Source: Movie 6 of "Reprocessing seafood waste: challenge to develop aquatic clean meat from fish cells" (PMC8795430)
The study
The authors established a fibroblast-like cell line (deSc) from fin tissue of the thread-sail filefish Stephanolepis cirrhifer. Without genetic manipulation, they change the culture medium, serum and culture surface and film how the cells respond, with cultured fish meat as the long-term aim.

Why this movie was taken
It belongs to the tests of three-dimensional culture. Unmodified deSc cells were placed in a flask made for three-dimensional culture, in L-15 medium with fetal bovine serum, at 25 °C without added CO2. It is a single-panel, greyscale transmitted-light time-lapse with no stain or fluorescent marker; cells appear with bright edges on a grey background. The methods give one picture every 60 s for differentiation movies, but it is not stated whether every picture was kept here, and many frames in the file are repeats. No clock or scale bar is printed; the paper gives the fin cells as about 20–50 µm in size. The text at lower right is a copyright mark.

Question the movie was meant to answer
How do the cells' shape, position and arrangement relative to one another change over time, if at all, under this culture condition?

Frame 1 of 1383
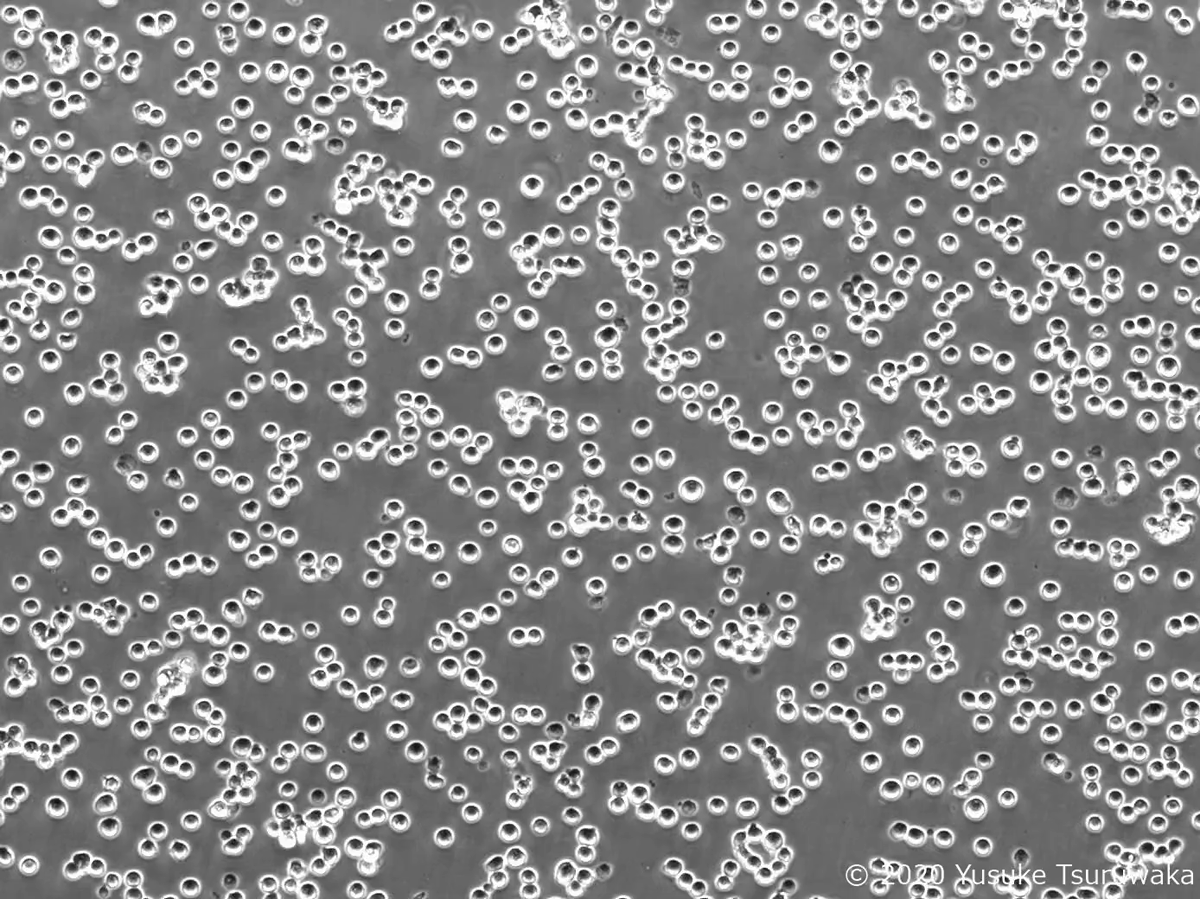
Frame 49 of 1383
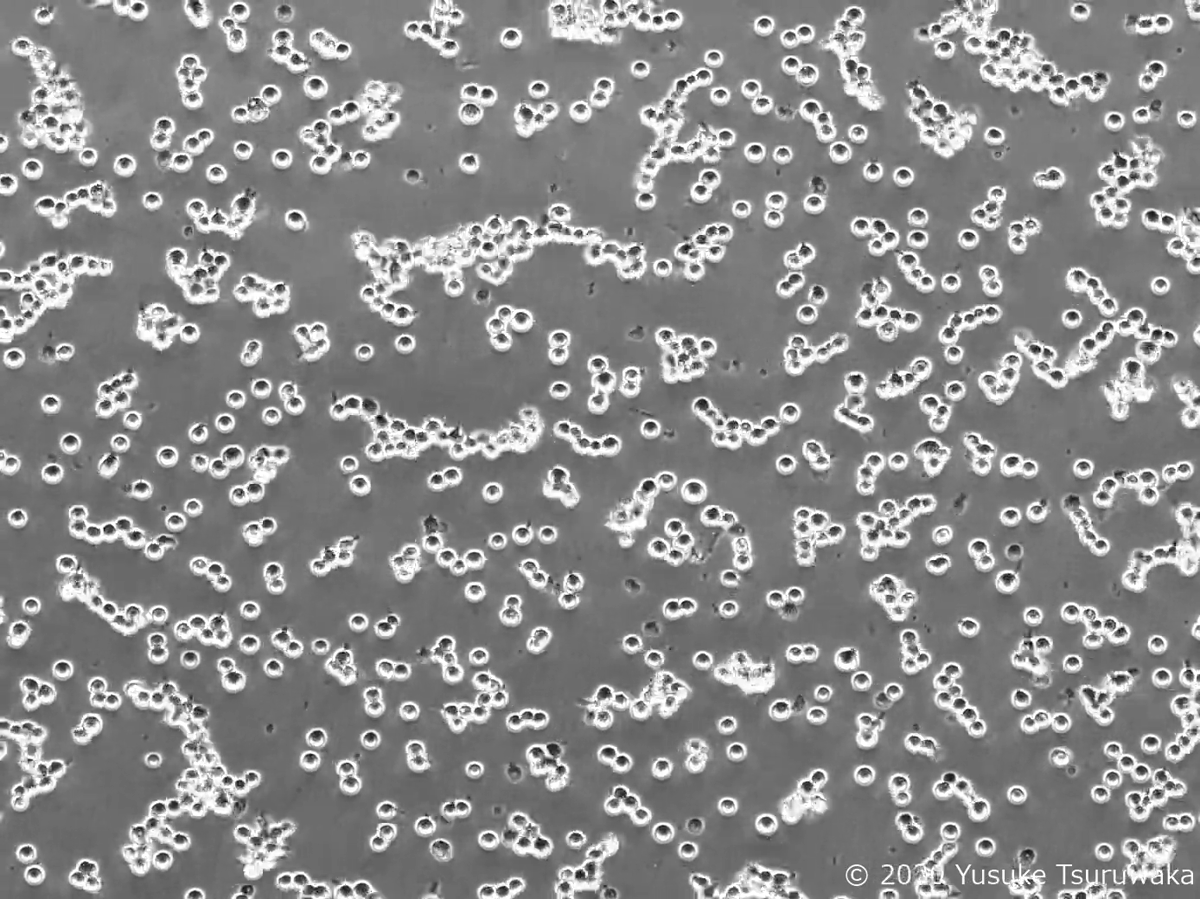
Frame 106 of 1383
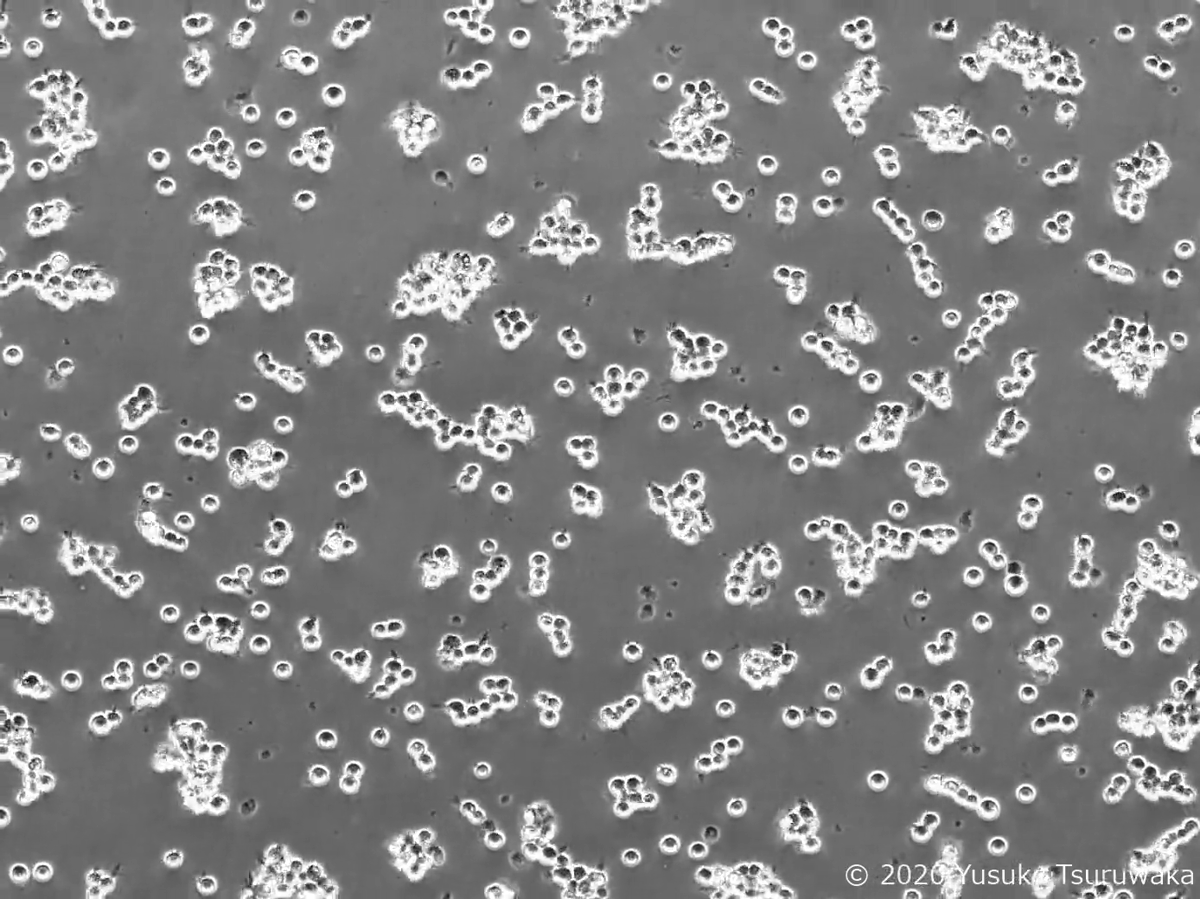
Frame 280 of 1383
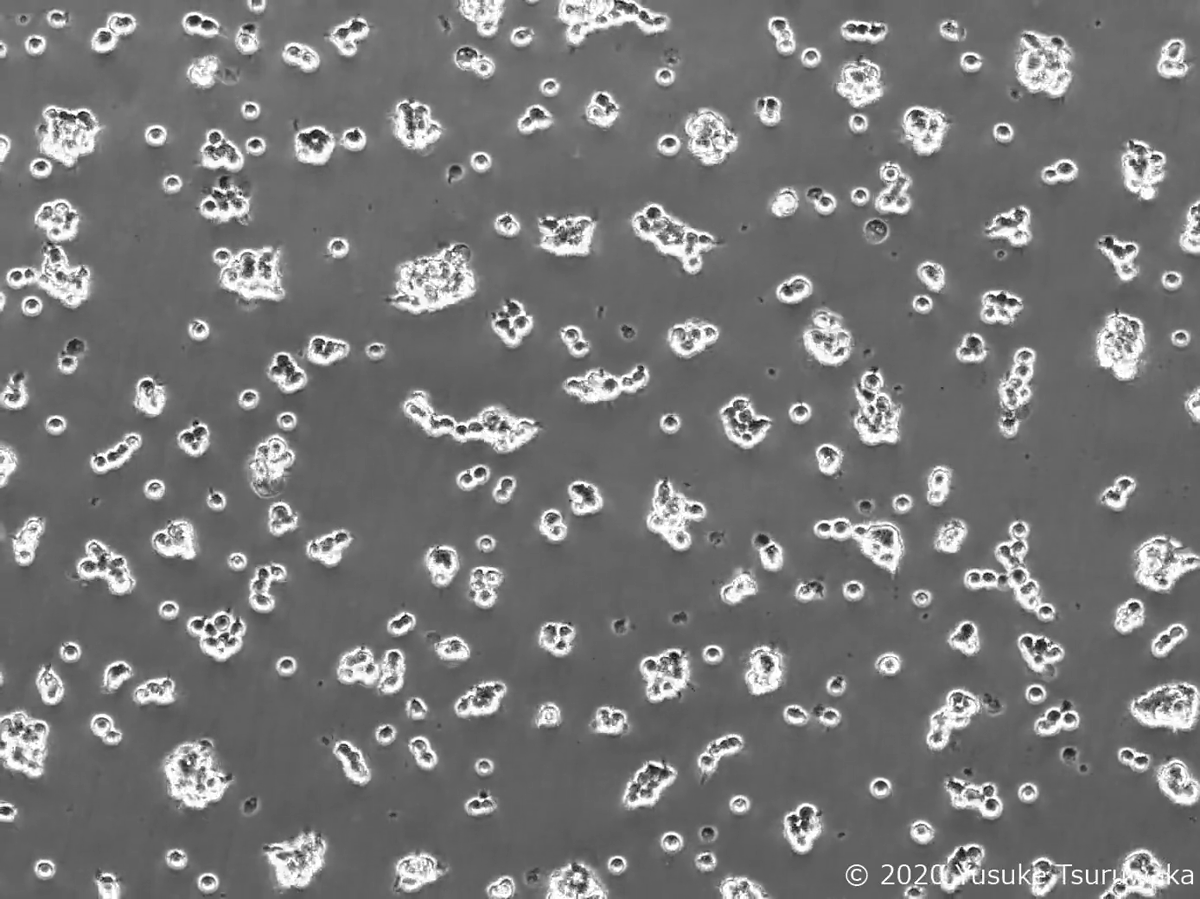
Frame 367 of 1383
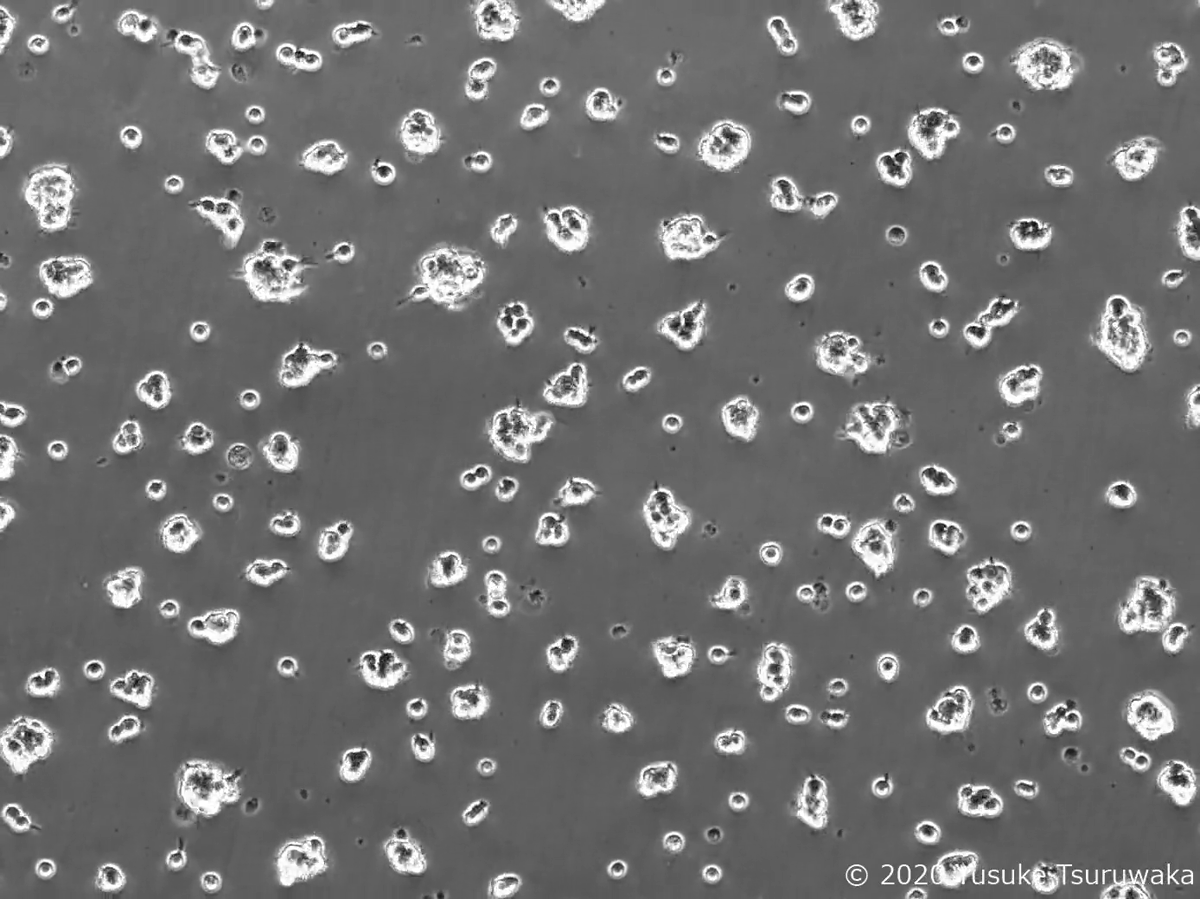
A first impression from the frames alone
Visible cell area falls more than fusion into spheres can explain: a missing-volume problem. Seen: cell-covered area falls from about 40% to 6% (notes), roughly 6.7-fold, yet the largest final aggregates are only about 3.5 to 4 starting-cell diameters wide, and many final bodies are much smaller. Established geometry: if cells keep their volume and fuse into equal spheres, projected area falls as the cube root of cells per sphere, so a 6.7-fold fall needs about 300 cells each; the largest visible bodies would hold only about 40 to 65 at unchanged volume. Inference: much starting volume has left the field, died, shrunk or compacted. The bright halo exaggerates early area, so part of the gap is optical. The outcome matters for cultured meat: efficient assembly and heavy cell loss would both look like fewer, larger bodies.

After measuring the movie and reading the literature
"Missing" cell volume depends on optical halo
Filefish fin cells seem to lose over half their volume as they clump into balls, but the size of that loss depends on how much bright optical rim is subtracted from cells and from balls, and with the same rim subtracted from both about 70–95% of the volume is accounted for.

Rounded filefish fin cells gather, round up and fuse. The first reader saw that visible area falls too far for volume-conserving fusion and inferred missing volume.

What cannot be tested comes first: this movie gives no heights, no viability and no independent measure of the aggregates' edge. The missing-volume claim needs the first and last.

The area fall is real as drawn, 36% to about 6%. But the outline is cell plus phase halo. Touching cells sit about 15–17 px apart inside 22 px outlines, so the halo adds about 3 px per side. That more than doubles one cell's apparent volume and inflates a large aggregate much less. Of about 1030 starting cells, the final bodies account for 459 without correction and 703–979 (68–95%) when one measured rim is removed everywhere. The largest body then holds about 96–128 cells, not 40–65. The reader named the halo as part of the gap; it could be most of it.

A direct check followed families of bodies that never touched an edge, with cells counted at frame 40. Fifteen families with 204 cells recovered 1.30 of their volume at frame 466, and eight families with 122 cells 1.18 at frame 580. No deficit appears, but values above one reveal under-counting in clumps and over-reading of irregular bodies, so a modest loss could hide. No counted multi-cell family reaches the last frames.

Several results go against me. Edge-free families lose 16–32% of apparent volume late (14–18 families). No correction reaches 100% at the end. Brightness peaks 8–9 px inside large aggregates, against 3–4 px in cells; if that were all halo, recovery would fall back to 45%, and a 5 px rim gives 66%. By eye the bright zone is granular and includes cells, so the truth probably lies between. A domed shape, as in the paper's SEM, would also lower recovery.

Visible disappearance of interior bodies accounts for at most about 1% after frame 466, and edge export is not the main cause then. Merges conserve estimated volume at contact (30 merges, median 1.0) and drop about 10% later, as rounding or compaction would.

The paper reports fusion and a size range; no volume or yield was found. Halo inflation of cell area is documented. Movie 7 cannot test this.

Verdict: the area fall is genuine; the volume deficit is not established. About 60% likely, halo and shape explain most of it; heavy loss (about 25%) is neither required nor excluded.

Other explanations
1) Substantial loss of cell volume (>30%) by death or slow shedding. For: 66–45% recovery if aggregate rims are 5–8.5 px; small bodies around aggregates late; late decline in edge-free families. Against: vanishing interior bodies carry at most about 1%, dark small bodies under 1% late, no deficit in 204 counted cells to frame 466 (biased upward). Dissolution from inside aggregates is untested. About 25%.
2) Real compaction or cell shrinkage of 10–25%, in addition to halo. For: edge-free families 0.81 from frame 754; unmerged bodies lose about 5–15% per 180 frames late. Against: rounding gives the same sign; late single-sized bodies number only 3–4. About 50%, not exclusive.
3) Net export over the edge as the main cause. Against: from frame 466 edge-free families fall as much (1.05 to 0.68 of start) as open ones (1.57 to 1.20, ratio 0.76). Before frame 466 only the few counted families bear on it. About 5%.
4) Lamp fade as main cause. Against: relative thresholds change final coverage only from 5.5% to 6.4%, though final volume from 1.59 to 1.93 million px3. Minor.

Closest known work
PMC4260842 (opened, passages), nearest: says classing phase halos as cells inflates cell area and confluency, and builds a correction. Same artefact; differs in adherent cells and no volume budget. Left as new: only the worked size of this bias in one aggregation movie.
PMC7787963 (opened, passages): mouse fibroblasts aggregate and compact on low-attachment plates, measured as falling covered area. Same readout; no volume budget in passages read.
PMC6023212 (opened, passages): falling spheroid area and rising circularity to a plateau in microwells. Different vessel.
PMC12191693 (opened, passages): another fish fin line forms spheroids from detached colonies; no time-lapse volume.
PMC7387529 (not opened, abstract): spheroid fusion departs from a liquid-drop model.

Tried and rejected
LoG cell detection was unstable (1383–2438 by scale), replaced by ring matching. Solid-body volume for early chains is invalid (10.9 million px3 at frame 1). Early dark-debris counts catch cell interiors. Counted families starting at frame 76 were rejected because clumped cells are under-counted (recovery about 1.9). The peak-depth measure did not give a usable aggregate rim, because granular cells and halo are not separable. The erasure control (13.8% removed, 13.8% measured) tests only the field sum, not gradual shrinkage. One lineage run printed nothing and was rerun.

